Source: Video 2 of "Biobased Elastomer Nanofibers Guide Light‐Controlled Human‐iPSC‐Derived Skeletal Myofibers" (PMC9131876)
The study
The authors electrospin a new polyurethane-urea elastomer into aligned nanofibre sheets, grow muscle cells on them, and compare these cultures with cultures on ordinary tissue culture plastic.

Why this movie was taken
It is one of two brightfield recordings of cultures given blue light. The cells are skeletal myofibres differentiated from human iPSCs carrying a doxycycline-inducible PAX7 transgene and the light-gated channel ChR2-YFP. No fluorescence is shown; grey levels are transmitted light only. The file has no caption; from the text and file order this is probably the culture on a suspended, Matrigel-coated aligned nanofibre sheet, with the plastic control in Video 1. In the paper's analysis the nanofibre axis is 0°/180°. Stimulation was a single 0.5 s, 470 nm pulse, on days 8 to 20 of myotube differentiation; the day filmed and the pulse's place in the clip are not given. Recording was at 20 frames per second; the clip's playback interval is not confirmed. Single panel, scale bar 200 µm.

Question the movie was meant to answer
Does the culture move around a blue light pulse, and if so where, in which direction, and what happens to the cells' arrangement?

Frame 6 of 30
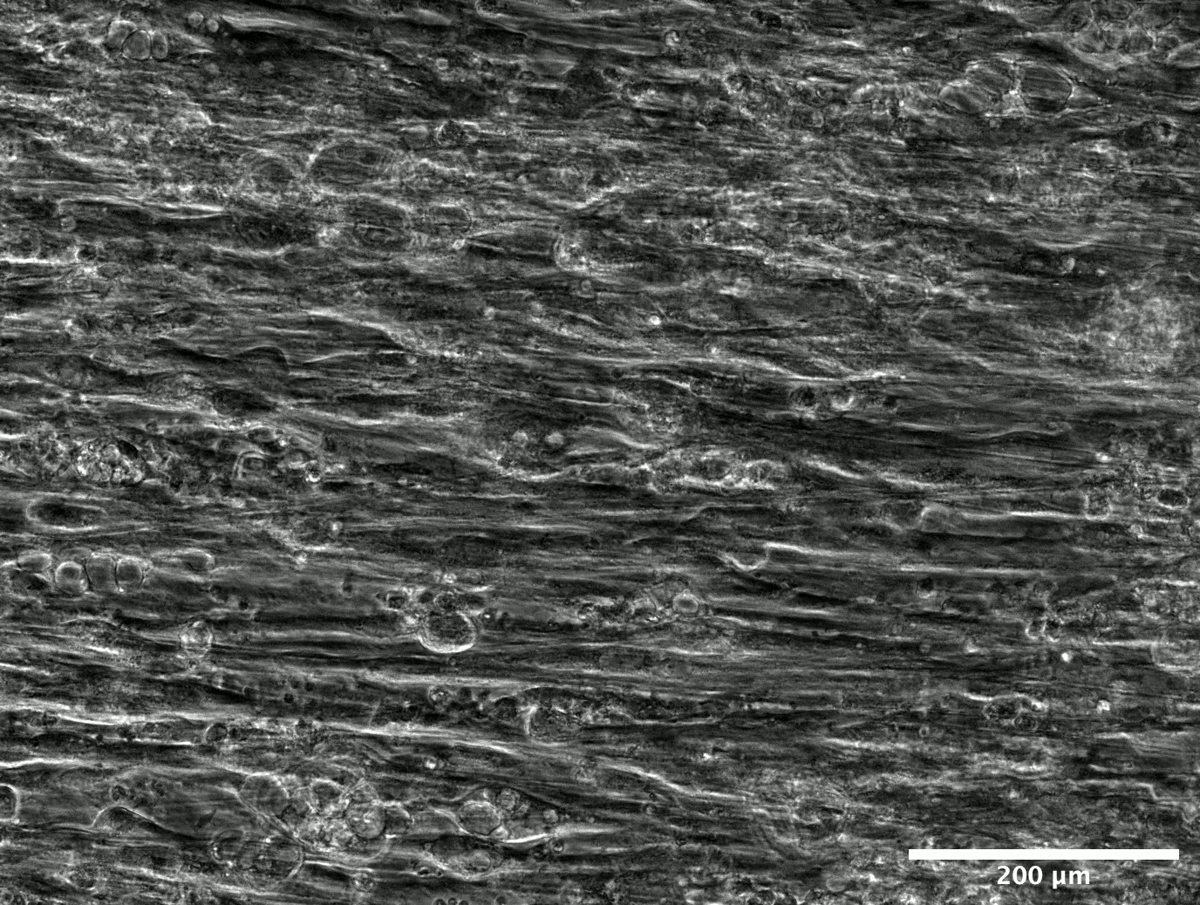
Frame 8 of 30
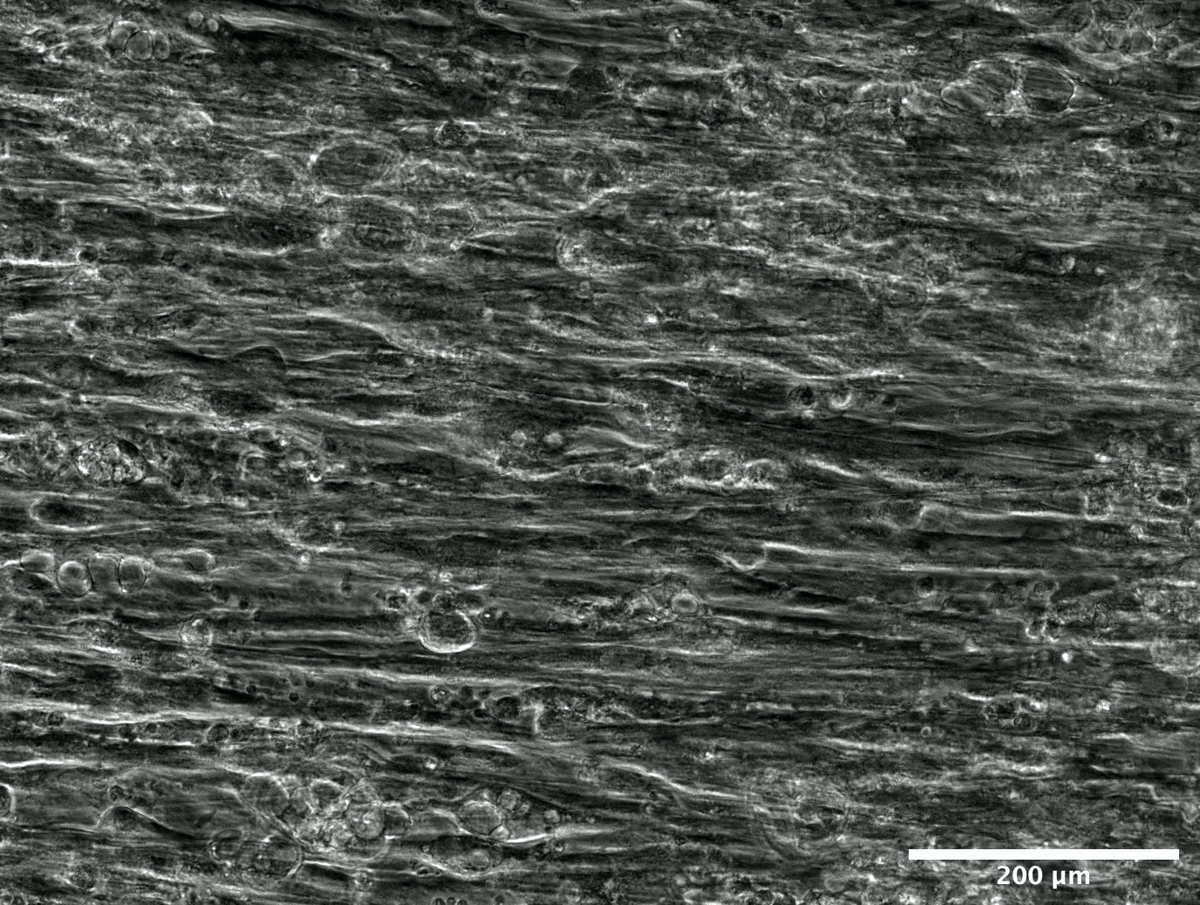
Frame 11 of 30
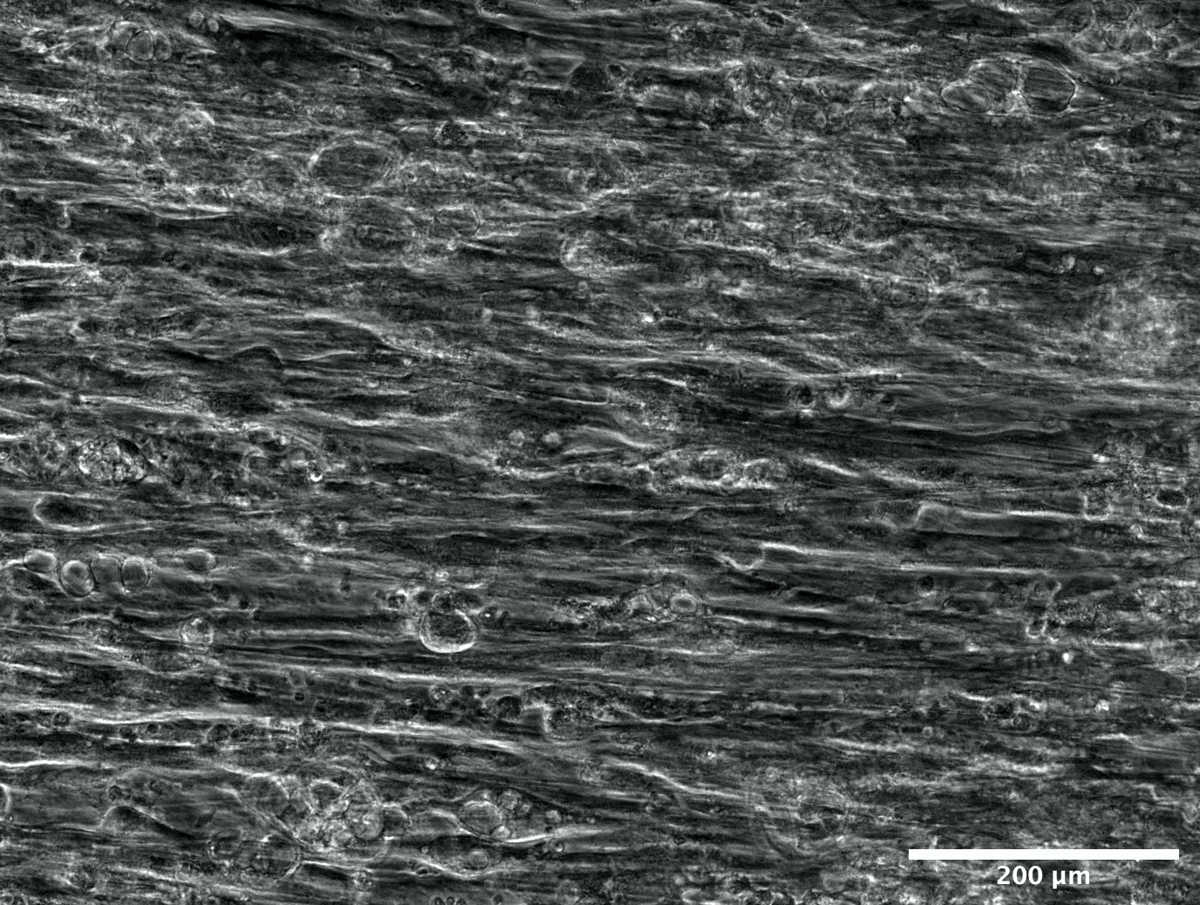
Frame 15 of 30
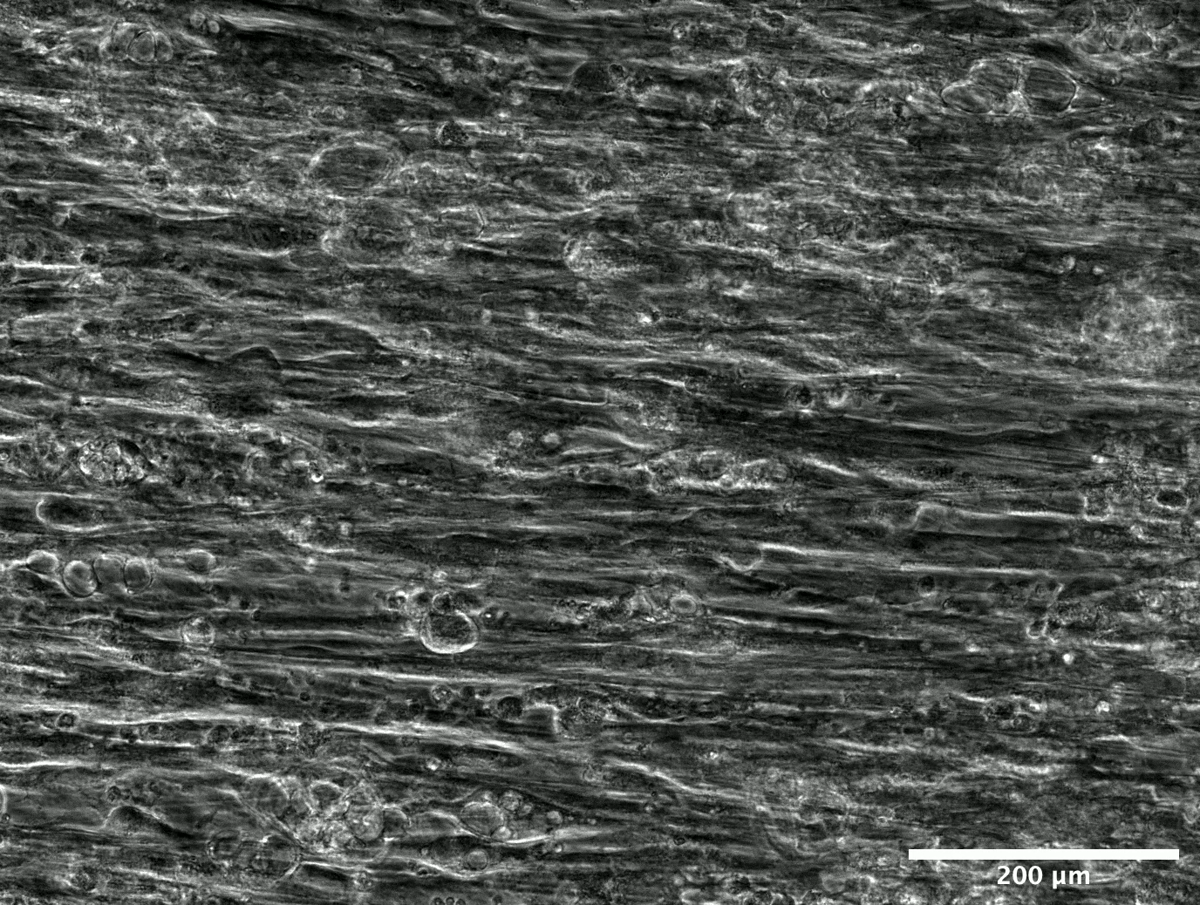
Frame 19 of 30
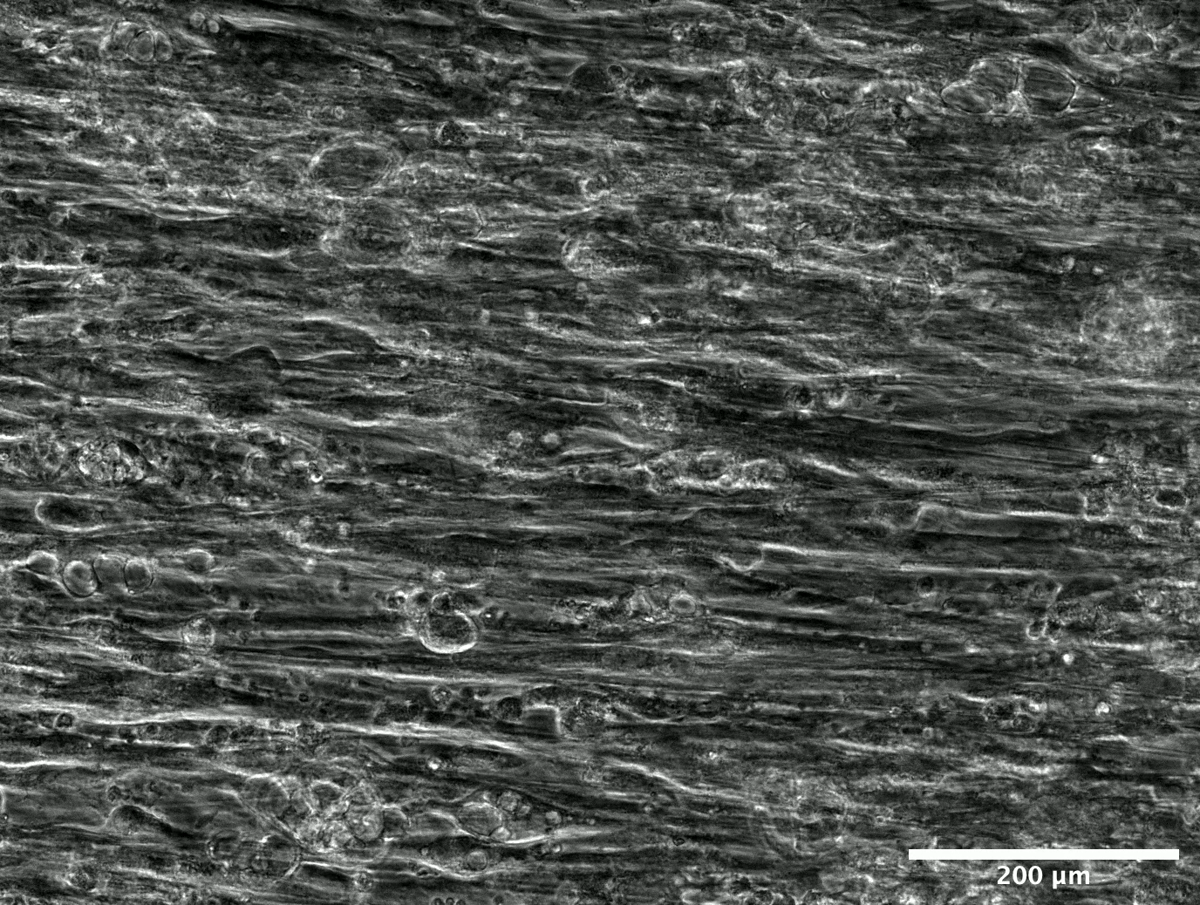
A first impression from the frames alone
A shear boundary between bands pulling in opposite directions passes through a nearly still cell cluster. Frames: at peak the row lies nearly 8 µm one way and the hump about 6 µm the other. The granular cluster, which lies between these bands, moves far less, although the oval body only a few tens of µm away travels with the row. The motion thus changes sign across a short distance, and reverses during recoil. Inference: neighbouring groups of myofibres are mechanically separate units with off-centre active zones or different anchor points, and the cluster marks a weakly coupled or well-anchored boundary. A passive cluster sitting by chance on the zero line of a smooth shear would look the same. Parallel alignment alone would therefore not ensure that bands add their force in one direction.

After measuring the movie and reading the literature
Neighbouring muscle bands slide opposite ways, gradually
During one twitch of a sheet of lab-grown human muscle, neighbouring bands slide in opposite directions, but the change between them is gradual and runs on well past the slow-moving cell cluster, so the cluster does not mark a sharp boundary.

What cannot be tested comes first. This is one twitch in one field, with no sarcomere or calcium image, no repeat pulse and no force measurement, so the cause of the pattern is inferred.

The opposed motion is real. By frame 15 the dark hump has moved 7.0 µm left, the oval body 9.5 µm right and the row of rounded cells 7.6-9.3 µm right, while the granular cluster between has moved 2.1 µm right. Motion before the twitch is 0.07 µm, recoil mirrors contraction, and two tracking methods agree in sign at 105 of 105 points.

The cluster does not mark a sharp boundary. The change of sign is a near-linear ramp at 4 of 4 positions, 50-105 µm wide, and wider still when measured between the band extremes. A synthetic sharp step came out about 10 µm wide, and a real sharp drop was resolved nearby. The zero line lies at the cluster's upper edge and continues for about 460 µm. The first reader's own refutation test, a smooth gradient with no feature at the cluster, is met at the sign change. Two results cut the other way: the cluster is the 6th stillest of 43 disordered patches, and motion changes steeply in size, not sign, just below it. A local slip there is not excluded.

The likeliest explanation is that bands shorten toward points at different positions along the axis. Along the fibres, 22 of 30 strips show a converging change of direction and 11 of 30 a diverging one. Around the cluster, upper strips converge at x=103-271 px and lower ones at x=341-607, so between these the upper bands move left and the lower right. This is not universal: 8 of 30 strips have no converging point in view, and contraction outside the field may drive them.

The claim that such bands fail to add their force does not follow. A fibre pulls inward at both ends, so opposite displacement is not opposite force.

In Video 1 (plastic), patches also move both ways along the fibre axis; the gradual boundary was not tested there. The paper states that vectors point along 0° and 180°, and Figure S8a shows this very field, but its speed maps carry no sign and the bands are not discussed. Shear between fibres is an established idea. What is left as new is a signed map of one field: an ordinary consequence of uneven shortening.

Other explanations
1) Mechanically separate bands with the cluster as an anchored or weakly coupled seam (about 12%). For: cluster 6th stillest of 43 patches; patch to its left about 0; steep change just below it. Against: no step where the sign changes, line continues about 460 µm, cluster moves and recoils with the lower band. Disordered patches in general are not stiller (median |dx| 3.4 against 3.0 µm).
2) The wider sheet moves because of contraction or anchoring outside the field, with this area as a passive shear zone (about 15%). For: 8 of 30 strips lack a centre in view. Against: converging changes outnumber diverging 22 to 11 strips. Cannot be tested without a wider field.
3) Drift, focus or tracking artefact (<2%): two trackers agree 105/105 in sign, noise 0.07 µm, recoil mirrors.
Functional claim, that bands fail to add force: untested and does not follow. A contracting fibre pulls inward at both ends (established), so displacement sign is not force direction.

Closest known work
Nearest: PMC9131876 (source, opened): same field, both axial directions stated, speed mapped. Left as new: only the signed map, i.e. where the directions change and how gradually.
PMC10427763 (passages opened): optogenetic myotubes with PIVlab vectors and speed per single myotube; no opposed neighbours in the passages read.
PMC6748884 (passages opened): finite-element fascicle, force passed by endomysial shear, clustered activation gives unbalanced strain; same principle, a model of native muscle, not culture.
PMC7511828 (passages opened): motion vectors and multi-directional motion in iPSC-cardiomyocyte sheets; heart cells.
PMC4650824 (opened): no match for displacement or direction.
PMC7744822, PMC7248366 (search openings only): shear of the matrix between fibres and its structure in whole muscle.

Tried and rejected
Sharp step at the cluster: rejected by 8-µm windows with step and ramp controls. Pinned cluster: it moves +2.1 µm and recoils, though it is 6th stillest of 43 patches. Disordered patches as still points in general: not stiller. A boundary unique to this place: 2-7 reversals per column. My own earlier wording that each band has a centre: rejected, 22 of 30 strips only. My earlier 40:22 count used overlapping neighbouring rows; replaced by the strip count. Artefact: rejected.
Limits: strips are not anatomical bands and neighbouring strips are not independent; residual image difference after warping at frame 15 is 16.5 against 25.1 grey levels before; 154 of 342 grid points failed r>0.7, and some narrow windows failed.

